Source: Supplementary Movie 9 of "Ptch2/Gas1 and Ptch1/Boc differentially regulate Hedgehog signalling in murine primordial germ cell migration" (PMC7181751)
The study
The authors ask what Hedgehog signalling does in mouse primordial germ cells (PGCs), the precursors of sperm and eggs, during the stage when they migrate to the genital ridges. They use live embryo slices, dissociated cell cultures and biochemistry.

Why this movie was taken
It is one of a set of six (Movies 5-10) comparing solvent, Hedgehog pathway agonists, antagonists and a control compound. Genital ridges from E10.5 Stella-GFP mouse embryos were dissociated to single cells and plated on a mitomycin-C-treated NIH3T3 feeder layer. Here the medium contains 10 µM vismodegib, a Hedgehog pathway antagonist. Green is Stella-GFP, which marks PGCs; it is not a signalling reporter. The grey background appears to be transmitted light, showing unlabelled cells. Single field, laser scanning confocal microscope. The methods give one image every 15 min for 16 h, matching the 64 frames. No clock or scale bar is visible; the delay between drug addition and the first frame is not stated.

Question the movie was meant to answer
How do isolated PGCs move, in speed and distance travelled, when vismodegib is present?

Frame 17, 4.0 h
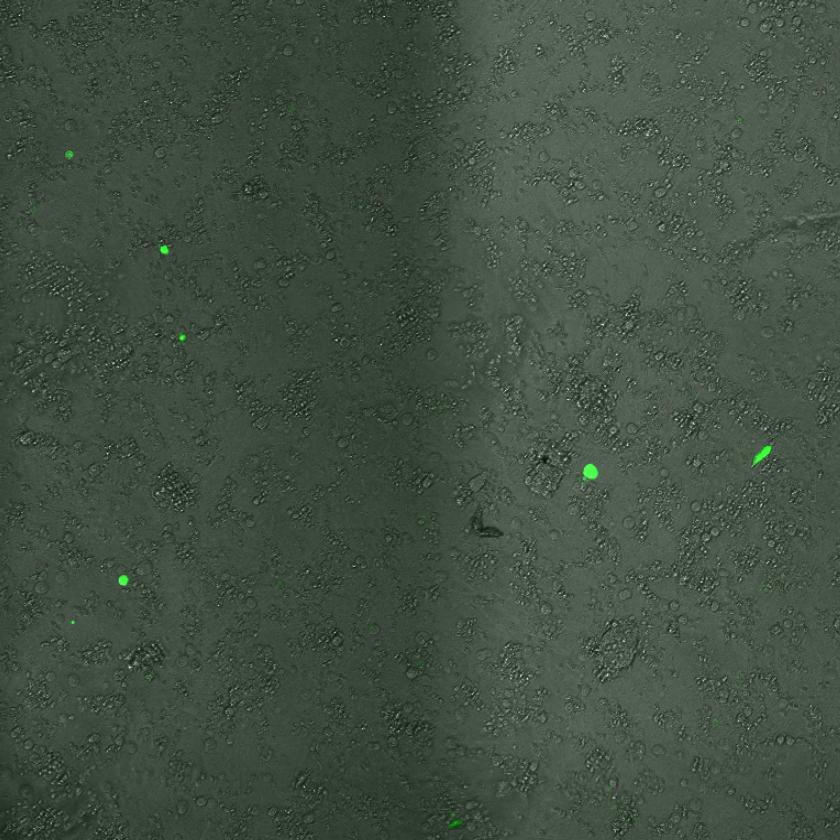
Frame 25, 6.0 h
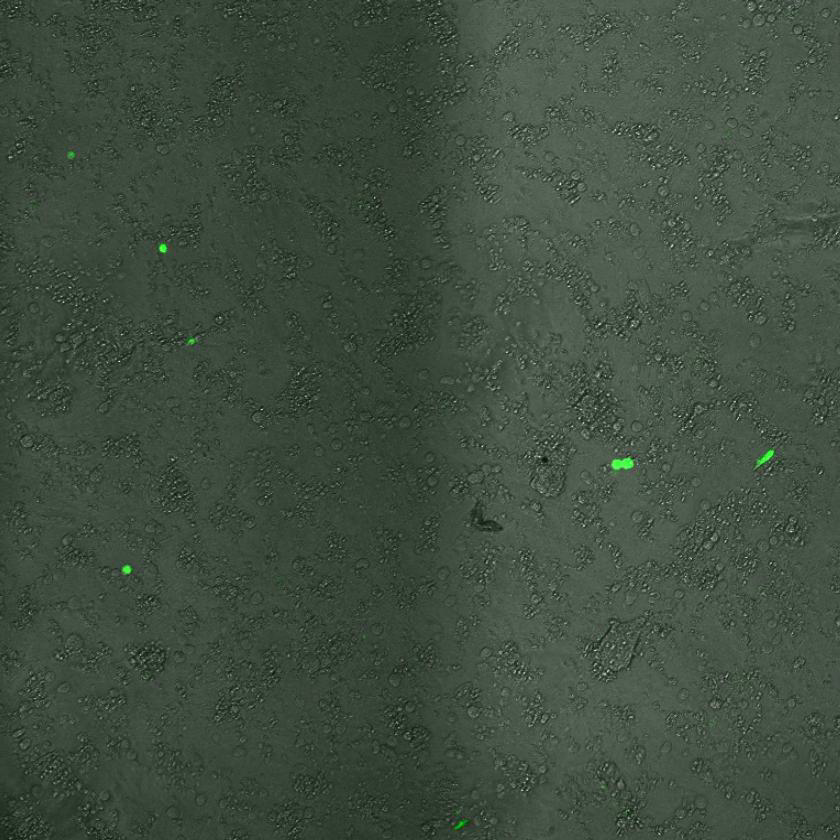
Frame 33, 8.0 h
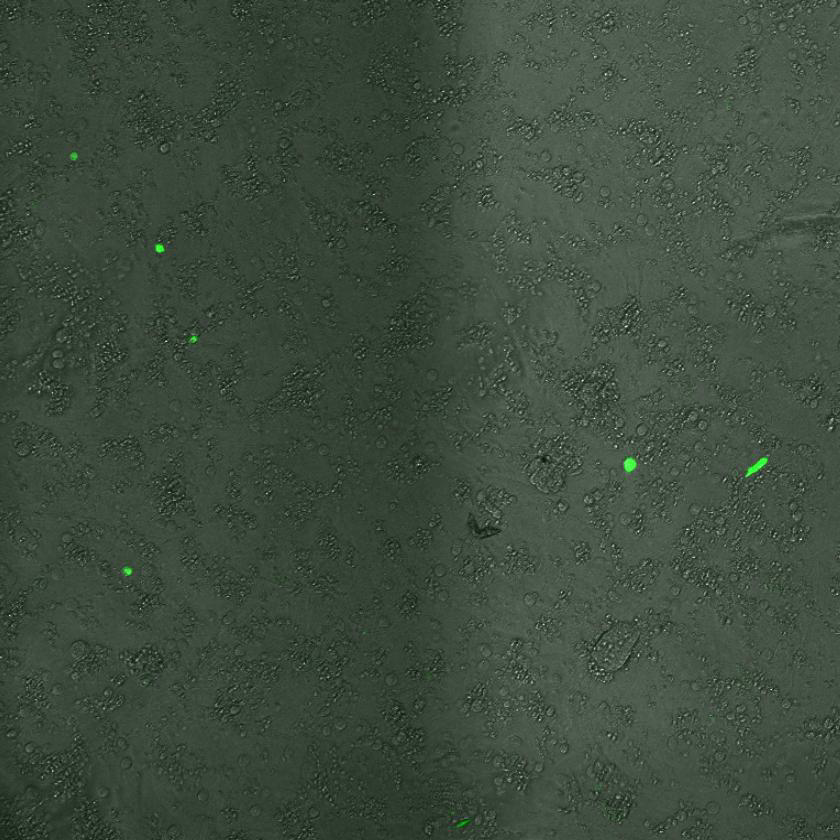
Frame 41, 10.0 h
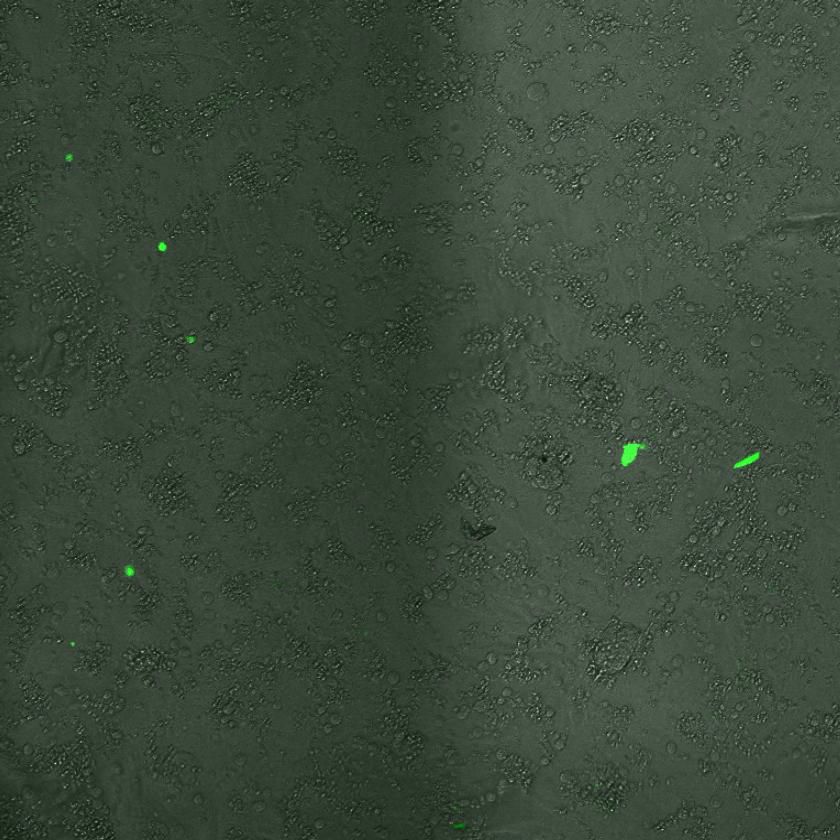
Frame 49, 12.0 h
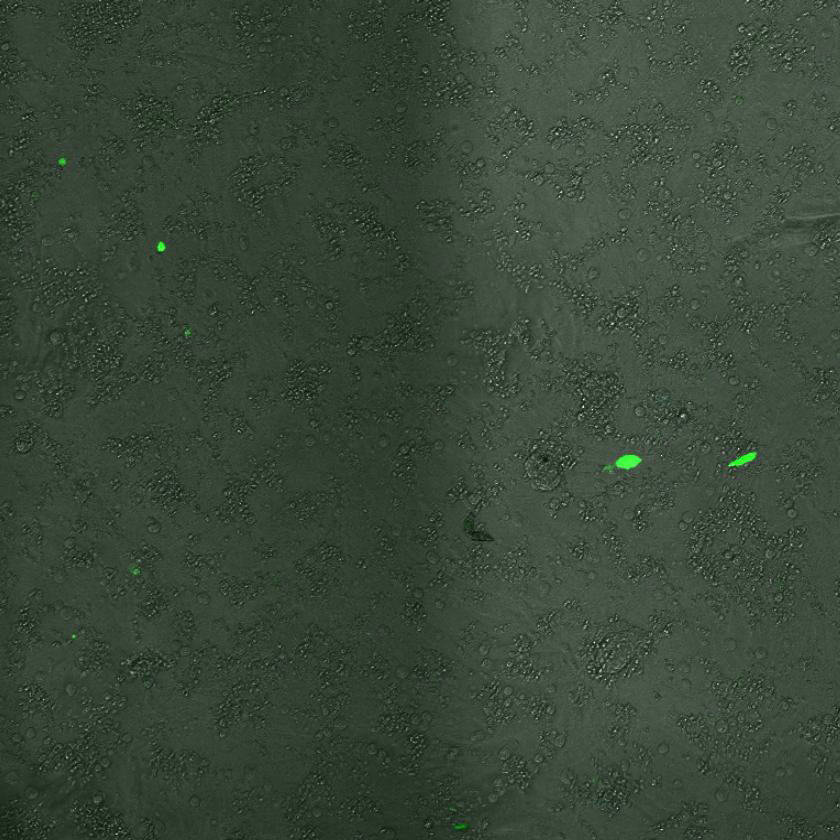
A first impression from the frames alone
Apparent division followed by reunion into one profile, which later spreads wider than the parent. One round body becomes two similar lobes at 5.0 h. These overlap by 6.2 h and look like one body by 7.8 h, which is then broad, spread and multipolar by 9.8-10.8 h. Furrow regression would give a binucleate cell; sisters held by adhesion or an intercellular bridge would give the same outline. The tight profile at 8.8-9.0 h is hardly larger than one lobe, which favours stacking or strong rounding. If it is furrow regression, drug effects or mitomycin-C carried over from the feeder become relevant. According to the notes, other movies in the set show two bodies then one spread body, so vismodegib need not be the cause.

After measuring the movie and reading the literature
Germ cell splits, then looks single again
A mouse germ cell appears to split in two and then look like one cell again; this also happens in solvent and in four of the five other movies, so it needs no vismodegib, and sister cells overlapping is likelier than a failed division, but without nuclei or depth images the movie cannot prove it.

The test that would settle this, counting nuclei or membranes in depth, cannot be run on these single-field movies. What follows rests on outlines.

In vismodegib one bright round cell becomes two similar lobes at 5.0 h. The shape and speed fit mitosis, but chromosomes are not seen. The lobes stay touching, draw together, and from 7.25 h only one compact body is visible. At 9.75-11 h it becomes broad and multipolar, 312-404 px against about 200 px for the parent. The described sequence is therefore real.

Whether it is reunion is a separate matter. In favour of one sister slipping out of view, area falls in one step between frames 27 and 28, a dim shoulder remains for two frames, and the body at frames 36-37 is about the size of one lobe. Later outlines are notched. Against this, the lobes never show a full gap, they approach gradually, and the body is near parent size at frames 28-33. Its later shrinkage is close to fluctuation in other cells, and cells with no visible division also double their area. In this cell alone, furrow regression or loss of one sister cannot be excluded.

The other movies help by analogy. Six further cells in 4 of 5 opened movies pass from two lobes to one profile: DMF 1, purmorphamine 2, Shh-N 2, cyclopamine 1. Tomatidine has none that is clear. These cells were hand-picked, so no rate is implied, but vismodegib is not required. One purmorphamine cell then comes apart into two bodies, about five hours after it first split: a single round outline can hide two cells. That is 1 of 7 single-profile cells; the other 6 are not seen to part. In Shh-N and cyclopamine the two bodies are fully apart before joining, which simple regression cannot produce, although fusion is not formally excluded. Their joined profiles are about pair-sized.

The paper plots velocity and distance for this experiment (Fig. 2d), and no mention of division or sister contact was found in the passages searched. Published work has E10.5 germ cells dividing with incomplete cytokinesis and remaining as small cysts that fragment (PMC8249907; PMC12978699), so lasting sister contact is expected. What is added is a live view of it in dissociated culture.

I put sister contact with overlap at about 65%, regression and loss of one sister at about 15% each. Adhesion versus a bridge is untested.

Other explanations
Furrow regression to a binucleate cell, about 15%: for it, no full gap, gradual approach, near-parent size at frames 28-33, single profile to the end; against it, the dim shoulder, notches at frames 42 and 44, and by analogy the one purmorphamine cell that parted again. One sister lost or out of the plane for good, the other spreading, about 15%: for it, one-lobe size at 36-37 and the fact that PGCs without visible division can reach 2.0-2.2 times their initial area (Shh-N 150 to 332 px, purmorphamine 152 to 304 px); against it, the notches and no detached green body; the missing sister was not found in transmitted light. Sister fusion, about 2%: the Shh-N pair stays one profile in frames 35-64, but overlap would too. Vismodegib as cause, under 5%: the sequence occurs in DMF (1 cell), purmorphamine (2), Shh-N (2), cyclopamine (1). Mitomycin carry-over: not testable, feeders common to all wells. Compression artefact for the two lobes: rejected, they persist for seven frames.

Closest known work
Nearest opened: PMC8249907 (passages): E10.5-E14.5 mouse PGCs divide with incomplete cytokinesis; sisters joined by bridges; about half of early bridges TEX14-negative; Tex14 mutants include syncytia. Same stage and expectation that sisters stay together; differs in being fixed gonads. PMC12978699 (passages): cyst formation from E10.5 and cyst fragmentation; fixed tissue. PMC3188585 (passages): E-cadherin-expressing PGCs migrate singly and aggregate at about E11; not sister-specific. PMC9669650 (abstract only): review of incomplete germline cytokinesis. Left as new: only a live view, in dissociated culture, of lobes regaining one outline; no such description was found in the searches, which cover open papers by title and abstract only.

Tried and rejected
GFP amount to tell one from two cells: saturated. Spread area as proof of two cells: undivided-looking cells double too. Small size at 8.75 h as strong proof of one sister: weakened on recheck, since other cells fluctuate similarly and frames 28-33 are near parent size. Halo fraction as a defocus test: rises from 0.52 to 0.62-0.64 at frames 28-29 but also reads 0.60-0.64 at 36-37 without a shoulder, so it is weak. Watershed lobes are unstable (159 and 78 px at frame 24). Automatic split/merge detector missed the vismodegib and DMF dumbbells because touching lobes form one object; its silence was not counted. Tomatidine cell seen as two bodies at frame 7 and parting at 61 not counted: origin unclear. Transmitted light did not show the missing sister. Earlier claim of 5 of 5 movies narrowed to 4 of 5.

